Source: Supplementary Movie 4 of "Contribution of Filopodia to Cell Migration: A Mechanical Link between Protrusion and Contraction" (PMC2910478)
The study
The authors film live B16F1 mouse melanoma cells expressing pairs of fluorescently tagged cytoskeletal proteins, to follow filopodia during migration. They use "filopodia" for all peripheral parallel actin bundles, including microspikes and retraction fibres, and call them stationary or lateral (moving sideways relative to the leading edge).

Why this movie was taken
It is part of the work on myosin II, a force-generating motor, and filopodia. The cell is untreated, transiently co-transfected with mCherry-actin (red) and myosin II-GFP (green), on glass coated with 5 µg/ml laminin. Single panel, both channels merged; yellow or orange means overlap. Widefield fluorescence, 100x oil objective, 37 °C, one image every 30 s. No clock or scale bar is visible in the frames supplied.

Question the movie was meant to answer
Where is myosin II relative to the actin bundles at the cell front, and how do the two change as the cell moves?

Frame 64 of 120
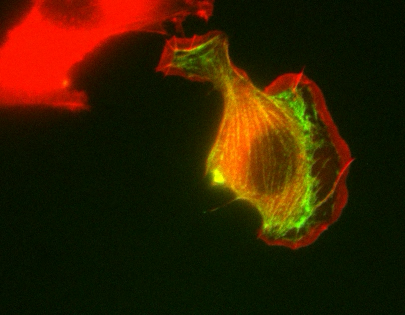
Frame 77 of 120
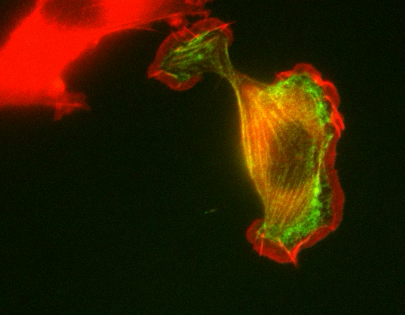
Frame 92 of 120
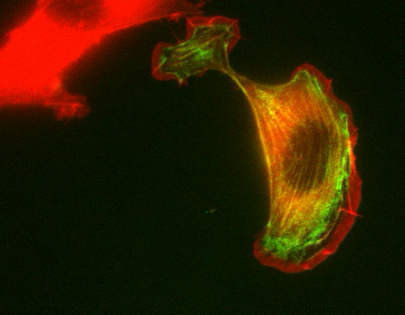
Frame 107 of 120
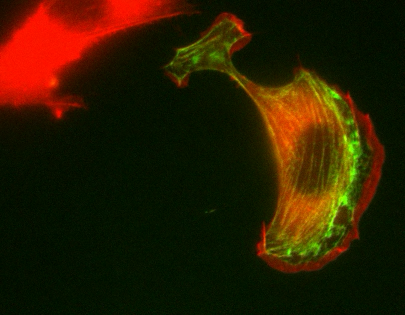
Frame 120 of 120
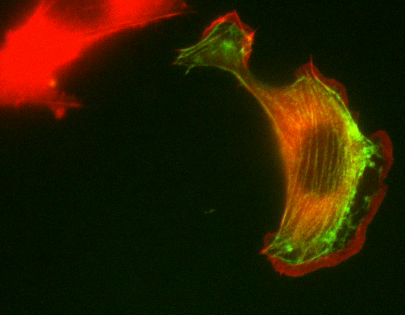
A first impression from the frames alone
Fibres across the nucleus may be former front arcs that the nucleus moved across. Seen: fine parallel fibres cross the nuclear region in frames 35-65. They become less orderly or fainter around the frontal collapse (72-89), then return as a few well-spaced, straight myosin-bearing lines (99-120). At 79-92 the arcs and clearest lines lie at the leading side of the nucleus. Later lines occupy more of its width as the nucleus advances, and the nucleus looks elongated along them. Inference: some lines may be arcs derived from lateral bundles, held near the substrate while the nucleus moved over or under them. This would extend the sequence from edge bundle to arc to perinuclear fibre. Alternatives are assembly in place, or better contrast as the cell flattens. Widefield imaging cannot say whether they lie above or below the nucleus.

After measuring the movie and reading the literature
A moving nucleus passes across old front arcs
In one crawling melanoma cell, two of the four clear actin-myosin fibres seen at the nucleus late in the movie can be followed back to arcs that lay in front of the nucleus before it arrived, and the other two to one shared arc.

What cannot be tested comes first. The movie has no nuclear or adhesion marker and no depth, and none of five other movies gave a usable repeat. Whether the fibres lie above or below the nucleus, and whether they are attached, stays open.

What is seen is continuity. The neighbouring cell does not shift by more than 0.2 px, so kymographs can be read against the glass. At frame 112 four clear lines cross the nuclear zone at two well-resolved heights. Two of them run back unbroken to frames 71 and 77-78, when they lay 14-20 px ahead of the nuclear front. Actin and myosin traced separately give the same start within 1 px, and ridge strength is two to three times the shuffle limit. The other two lines share one parent ahead of the nucleus, with weaker support. By eye, a lateral bundle at the edge in frame 66 is drawn in during the frontal collapse and is the bright arc beside the nucleus by frame 72: one event. Two earlier fibres start ahead of the nucleus and end behind its rear, where they may merge with the trailing edge.

Several measurements go against a general rule. A strict tracer starts 19 of 32 traces ahead of the nucleus but 12 inside; among earlier lines it is 7 of 17 ahead and 9 inside. Some inside starts are breaks in faint lines, but assembly in place remains likely for some. Late lines are still in frames 78-88, then drift back at 0.3-0.5 px per frame, so roughly 30% of the relative movement is fibre drift and 70% nuclear advance. This weakens the idea of firm attachment to the glass. The stated fading in frames 72-89 was not found, and nuclear elongation is slight.

The source paper already states, for this movie, that arcs end up in the cell body by rearward transport and forward cell movement. Figure 6 shows four minutes at the front and no passage across the nucleus. Conversion of arcs into ventral stress fibres is established (PMC4714978), as is a nucleus moving relative to immobile ventral fibres (PMC9120458). What remains is that single arcs in this cell reach the nuclear zone, whereas a review describes arcs disassembling before the nucleus (PMC3718327) and another study finds fine fibres assembling under it (PMC7877910). This is a new case of a known kind, in one cell. TIRF or confocal imaging with nuclear and adhesion markers would decide level and attachment.

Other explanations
1. Assembly in place (cortical stress fibres, PMC7877910). For: 12 of 32 traces, and 9 of 17 early ones, start inside. Against: the two best late lines predate nuclear arrival, estimated at f84-86 and f92-94, by 9-17 frames; some inside births are tracer breaks (x=316 at y=175 lies where the line at x=318, y=165 should pass). Source of the best late lines: 3%. Source of some finer or earlier lines: about 55%.
2. Better contrast only. For: contrast rises late. Against: the same lines are bright in f71-90 outside the nucleus. Alone 3%; contributes, likely.
3. Dorsal cables. Cables that carry the nucleus are unlikely (5%), since lines and nucleus move in opposite directions. Dorsal arcs not coupled to it: about 35%.
4. Splitting of one arc into two late lines: about 50% (shared parent).
5. Drift, repeats or codec: below 1%.

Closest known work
Nearest: PMC2910478 (source, opened): same cell, edge bundle to arc to 'cell body'. Left as new: individual arcs followed to, and some across, the nuclear zone.
PMC4714978 (opened, passages): arcs flow inward, fuse and become ventral stress fibres; thin ventral fibres often lie below the nucleus. Same principle; passages read do not trace single arcs across a nucleus.
PMC7877910 (opened, passages): about 80% of cortical stress fibres assemble under the nucleus, de novo. Same place, other origin; may well apply to our inside-born lines.
PMC3718327 (opened, review): arcs move to the nucleus and disassemble before reaching it; cites Nemethova et al. for filopodial filaments reused in lamellar stress fibres in B16 and fish fibroblasts. Our best lines do not disassemble first.
PMC9120458 (opened, passages): nucleus moves relative to immobile ventral fibres; rearward movement, no arc origin.
PMC12582641 (abstract only): stress fibres rotate with the keratocyte cell body.

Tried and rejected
Forced backward traces merged late neighbours into one parent and gave false paths. The gap-stopping tracer breaks faint lines and counts fibres repeatedly across heights; neither tracer is unbiased. The nuclear edge fails at y=155 around f79-83, and y=145 used borrowed edges. Early lines forced from f55 to f25 had ridge signal in only 65-100% of frames, with no shuffle control. 'Fibres fade in 72-89' rejected. 'Fibres nearly fixed to the glass throughout' rejected for late lines. Movie 6 kymographs inconclusive. Searches cover the older keratocyte and fibroblast literature poorly.

